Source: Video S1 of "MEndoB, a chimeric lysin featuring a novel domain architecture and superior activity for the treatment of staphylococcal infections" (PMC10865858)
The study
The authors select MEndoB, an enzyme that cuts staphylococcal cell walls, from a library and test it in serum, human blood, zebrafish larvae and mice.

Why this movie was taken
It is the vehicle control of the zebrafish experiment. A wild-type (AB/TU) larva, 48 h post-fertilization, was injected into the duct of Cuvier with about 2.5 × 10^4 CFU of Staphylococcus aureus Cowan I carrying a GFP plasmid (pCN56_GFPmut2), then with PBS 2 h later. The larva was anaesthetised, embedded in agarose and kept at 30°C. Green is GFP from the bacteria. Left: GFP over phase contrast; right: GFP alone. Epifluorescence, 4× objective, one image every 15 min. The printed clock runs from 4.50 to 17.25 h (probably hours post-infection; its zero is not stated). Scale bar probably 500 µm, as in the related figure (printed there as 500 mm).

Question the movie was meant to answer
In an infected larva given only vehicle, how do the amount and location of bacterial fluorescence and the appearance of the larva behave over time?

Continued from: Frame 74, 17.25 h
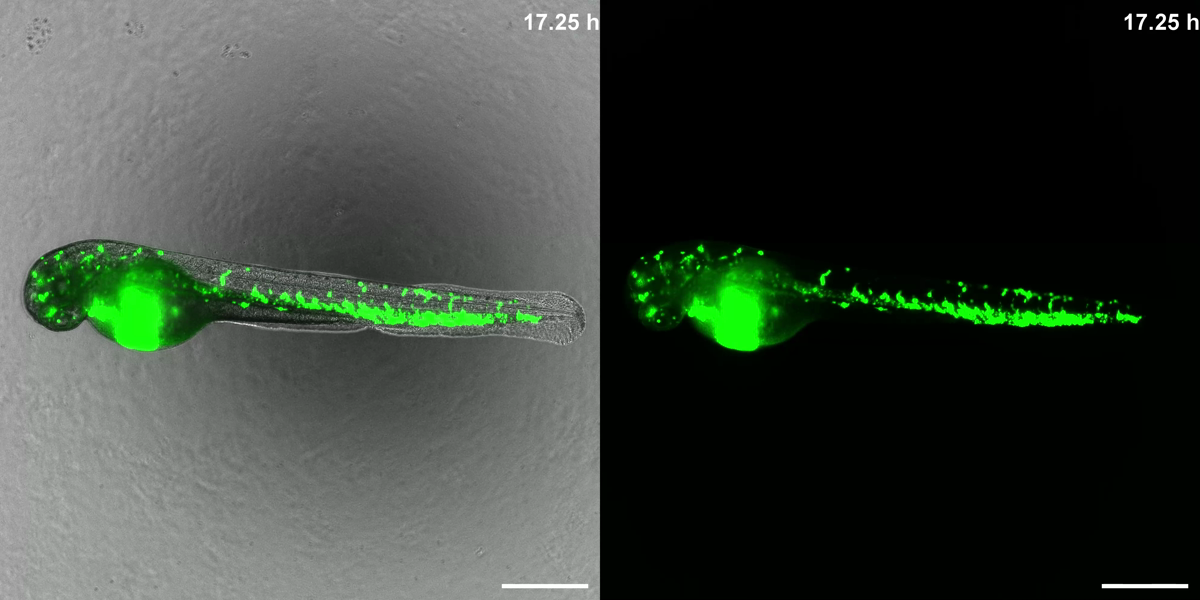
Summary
In this larva, bloodborne S. aureus lodges at a few sites and then outgrows innate defence. By 4.50 h, GFP-carrying bacteria lie over the anterior yolk, around the eye and in the caudal vein region, probably held by phagocytes or vessel lining, although no host cells are labelled. Until about 5.00 h the load is nearly steady while some trunk foci shift at speeds that would fit crawling phagocytes. From then on GFP rises almost without pause: tail GFP gains about half by 6.50 h, the yolk deposit grows gradually and faster from about 7.50 h, and head and trunk foci build from about 7.50 h. There is no plateau: from 10.75 to 12.00 h the bright area along the trunk nearly doubles. By 17.25 h trunk foci form a nearly continuous band from tail almost to yolk, and a mass in the heart region abuts the yolk deposit. Most foci enlarge in place, so local multiplication is the likeliest cause, with some seeding or more GFP per bacterium possible.

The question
The movie answers clearly for the bacteria and partly for the larva. With vehicle alone, bacterial GFP rises strongly and no region shows lasting clearance: compare 4.50, 10.75 and 17.25 h. The original sites persist and enlarge. Saturation and scatter prevent measurement of growth in the yolk, and bright area exaggerates growth of small foci. In the study's companion movie of an enzyme-treated larva, GFP is much weaker at 4.50 h and nearly gone by 8.50 h, but one larva each, with unknown starting loads, cannot establish the enzyme's effect. The larva stays straight with visible muscle segments. Its tail just ahead of the tail fin narrows by about 40 µm between 7.50 and 11.25 h, which the treated larva does not show, and its dorsal fold becomes uneven by 17.25 h. Tail-fin creases and darkening of eye and yolk also occur in the treated larva, so they are not specific to uncontrolled infection. Heartbeat and death cannot be judged.

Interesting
1. One trunk focus probably moves headward at about 5 to 9 µm per minute (4.75 to 5.50 h), near or above the roughly 4 µm per minute reported for zebrafish neutrophils on the heart (PMC7604347), but most foci later stay fixed. Infected phagocytes may stop moving or die, leaving bacteria to grow where they stop, or bacteria may sit on vessel lining. Confidence: moderate for the change, low for the cause. Test: image labelled macrophages, neutrophils and endothelium every minute, with a cell-death dye.

2. Bacteria form dorsoventral streaks above the tail band, first visible at about 7.00 to 8.00 h and joining dorsal foci by 16.75 h, and a bent streak behind the yolk made by two foci that meet by 13.75 h. They may be filling small vessels and blocking flow. Confidence: moderate for the pattern, low for blockage. Test: confocal imaging of labelled endothelium and red cells.

3. The fin fold narrows from about 7.50 h, while the load is rising. This could reflect epithelial damage from bacterial toxins or failing circulation, or only focus and agarose mounting. Confidence: low to moderate. Test: several mounted uninfected and treated controls, toxin-deficient bacteria, and heartbeat and blood-flow recording.

